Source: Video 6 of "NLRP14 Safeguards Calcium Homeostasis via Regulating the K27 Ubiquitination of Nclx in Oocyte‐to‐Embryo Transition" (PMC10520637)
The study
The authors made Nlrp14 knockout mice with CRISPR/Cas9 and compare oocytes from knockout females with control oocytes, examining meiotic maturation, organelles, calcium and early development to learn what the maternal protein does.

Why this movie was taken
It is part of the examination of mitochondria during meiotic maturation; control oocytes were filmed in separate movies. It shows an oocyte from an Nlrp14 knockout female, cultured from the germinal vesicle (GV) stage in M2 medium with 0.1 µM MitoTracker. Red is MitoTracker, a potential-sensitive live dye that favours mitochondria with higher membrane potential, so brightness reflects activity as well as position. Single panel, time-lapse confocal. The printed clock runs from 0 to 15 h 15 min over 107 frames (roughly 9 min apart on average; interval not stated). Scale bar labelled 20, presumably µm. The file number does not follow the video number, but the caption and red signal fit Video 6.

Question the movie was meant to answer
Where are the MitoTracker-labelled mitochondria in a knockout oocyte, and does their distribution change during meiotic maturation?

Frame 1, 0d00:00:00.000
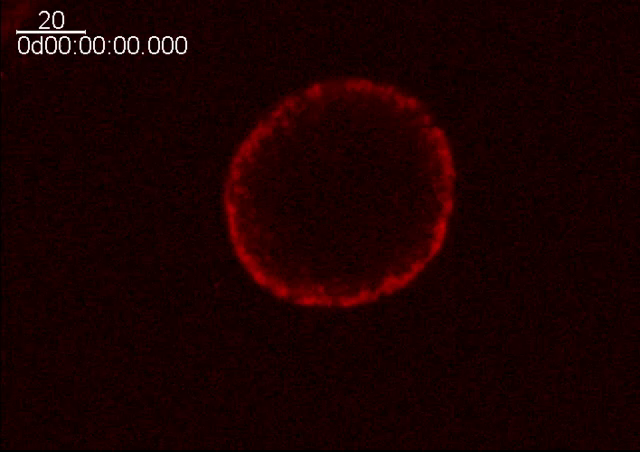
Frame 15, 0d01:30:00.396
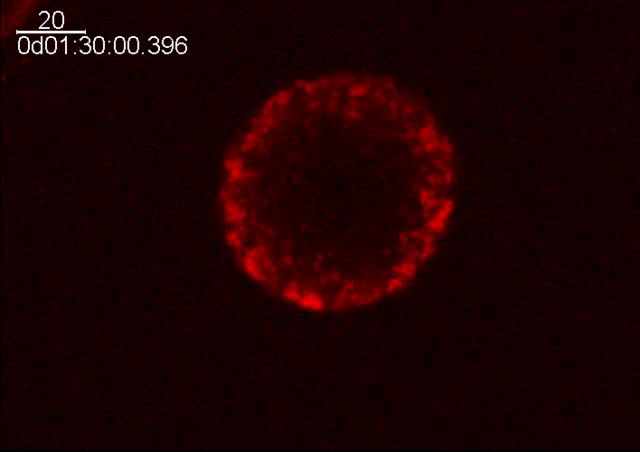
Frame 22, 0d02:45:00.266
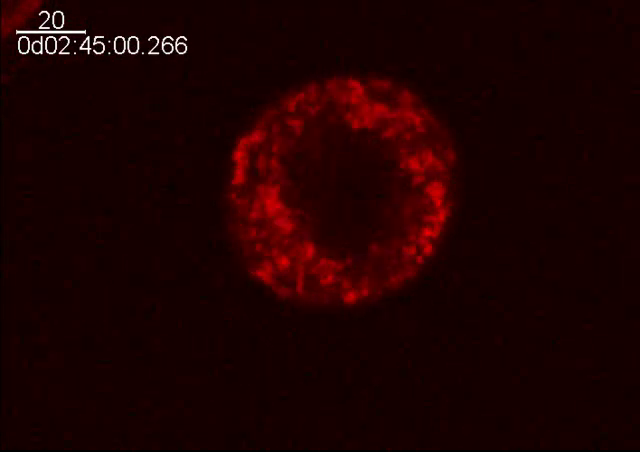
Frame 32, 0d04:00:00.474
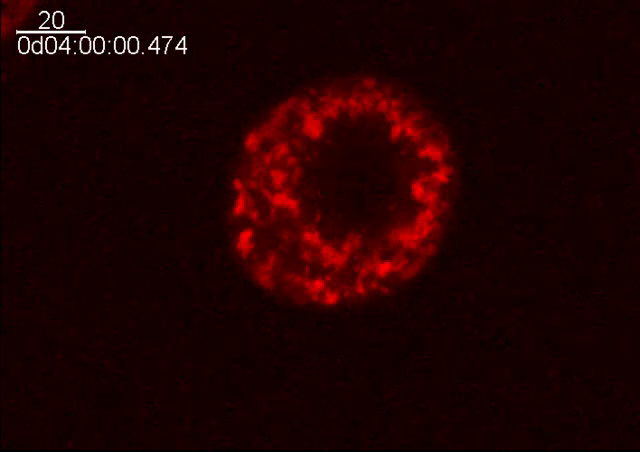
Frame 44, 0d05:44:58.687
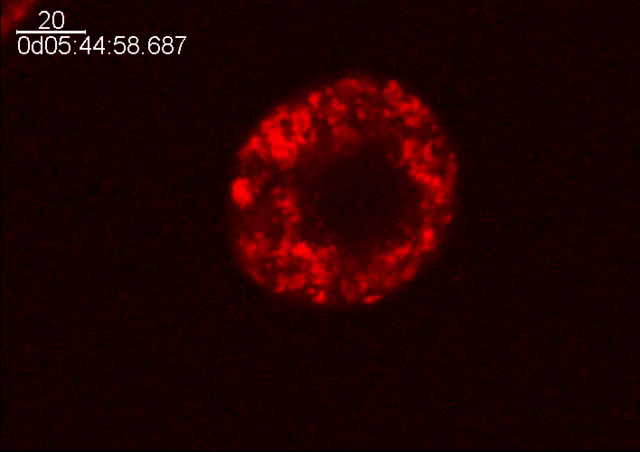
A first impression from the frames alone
Active mitochondria start as a thin cortical shell around an almost unlabelled interior. Seen: at time zero MitoTracker-positive mitochondria form a thin, nearly continuous subplasmalemmal layer, with no perinuclear enrichment or label scattered through the deep cytoplasm. Known: normal GV oocytes carry mitochondria through the cytoplasm with perinuclear enrichment, and cortical mitochondria can be more polarised. From the earlier notes: control oocytes in this study already show dim deep or perinuclear label at their first time point, and a second knockout oocyte also starts with a shell. Inference: loss of NLRP14 either mislocalises mitochondria or leaves the deep population present but poorly polarised. These are different defects, and this dye cannot separate them.

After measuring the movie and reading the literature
Knockout egg's stained mitochondria start as a rim
In the two filmed mouse eggs lacking NLRP14, the mitochondria that take up a voltage-sensitive dye first appear as a thin layer under the cell surface, as the authors already reported, but the dye was still loading, so the empty-looking interior does not show that mitochondria are missing there.

First, what is missing: no potential-independent mitochondrial marker at the GV stage, no loading control and no uncoupler. The cause of the shell is therefore untested, here and in the paper's movies.

The shell itself is real. With one measure on all five filmed oocytes, the ratio of MitoTracker at 0-6 µm to 10-16 µm depth at the first time point is 4.5 and 6.2 in the knockouts and 1.10, 1.14 and 0.64 in the controls: 2 of 2 against 0 of 3. In the main movie the signal peaks 2-4 µm below the surface and falls 15- to 20-fold toward the core, without saturation and near the equator. The finding's window holds about six true time points, because many frames repeat.

It does not last. The ratio falls to 2.5 at 1 h 15 and 0.97 at 2 h 15. Dye stays in the medium and no loading time is given. Estimated total dye rises about 1.5-fold in 1.5 h while the rim stays level, so new labelling must contribute; mitochondria moving inward with a fixed amount of dye would have dimmed the rim. My attempt to separate motion from filling was uninformative.

Loading alone is not a full answer, since controls that are as dim or dimmer are not shells. But loading times may differ between movies, and five cells cannot exclude that.

The reader's two alternatives are not exhaustive. In Video 8, ER-Tracker also begins cortical (ratio 2.15, later 1.12), against 0.94 in control. This is one cell each, and the size depends on the mask. Low mitochondrial potential alone would not predict it; joint mispositioning or slower dye entry would. Uhrf1-null oocytes, with reduced NLRP14, have mislocalised mitochondria and ER.

Against a lasting absence of deep mitochondria, the paper's own images show knockout mitochondria across the section in Figure 5A and, at MII with two labels, Figure 7B. JC-1 shows green signal through the knockout cytoplasm with red only at the rim.

The source paper already reports the shell: mitochondria 'always concentrated in the subcortical region', citing these videos. 'Always' is too strong. The norm of perinuclear enrichment is also disputed; one atlas found even labelling in fresh GV oocytes.

Verdict: observation confirmed in 2 of 2 knockout oocytes, interpretation partly supported, already in print. What is left is a caution about unequilibrated dye and an ER-dye shell seen once.

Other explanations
1. Deep mitochondria present but poorly polarised, as sole cause (about 20%). For: JC-1 in Figure 5C, red only in a faint rim and green throughout; lower red/green ratio in 5E. Against: the ER-Tracker shell in Video 8 (n = 1). JC-1 red also depends on dye concentration, so it shares the loading problem.
2. Dye front only, with cortical mitochondria trapping dye first and no genotype effect (about 20%). For: dye in the medium and no loading time given; rising totals and inward-moving edge; ratio reaching about 1 by 2 h 15, and the ER dye filling in too. Against: 0 of 3 controls show a shell. Time from dye addition to frame 1, imaging day and denudation are unknown for each movie, and 2 against 3 cells cannot exclude such differences.
3. Different meiotic stage or focal plane (about 5%). For: no nucleus seen at the start in either knockout, whereas Video 7 control has a visible nucleus. Against: diameter looks equatorial and the shell lasts about an hour.
4. Saturation, bleaching or repeated frames: rejected for the shell itself.

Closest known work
Nearest: PMC10520637 (source, opened), same observation and same movies, stated in text. Nearest independent: PMC10209520 (opened at passages; its figures not viewed), Uhrf1-null fully grown oocytes with mitochondria and ER mislocalised, lattices lost except subcortically, NLRP14 reduced; different gene, static images after 1 h in 1 µM dye.
Left as new: only the measured ratios, the unequilibrated-dye caution and the ER-Tracker shell in one oocyte.
PMC11484396 (opened): normal fresh GV oocytes evenly labelled, no perinuclear clustering; control patterns vary widely between studies.
PMC7652752 (passages): control GV oocytes, mitochondrial calcium signal higher round the nucleus than at the cortex.
PMC7770107 (passages): NCLX knockdown lowers JC-1 potential and ATP; no shell in passages read.
PMC13212597 (passages): Nlrp14 deletion leaves NLRP5 localisation intact; no mitochondrial result found.
PMC2935378 (passages): Mater mutant has normal mitochondrial volume fraction.

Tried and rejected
Sector-wise radial cross-correlation, to tell inward motion from new labelling, recovered a simulated 6 px shift (-6.0), but between true time points correlations (about 0.53-0.76) were close to the null (0.57) and shifts inconsistent: uninformative on motion. Saturation, bleaching and area change do not explain the shell. Searches on dye penetration or subcortical potential and NLRP relatives gave no closer case. A looser-mask radial analysis put part of the rim outside the cell, and its early deep/shell ratios made the ER shell look weak (0.67-1.1); it was replaced by a check, in which the ER ratio is 2.15, also mask-dependent. A check fits Video 6 and 8 cells automatically but uses hand-placed circles for Video 5.

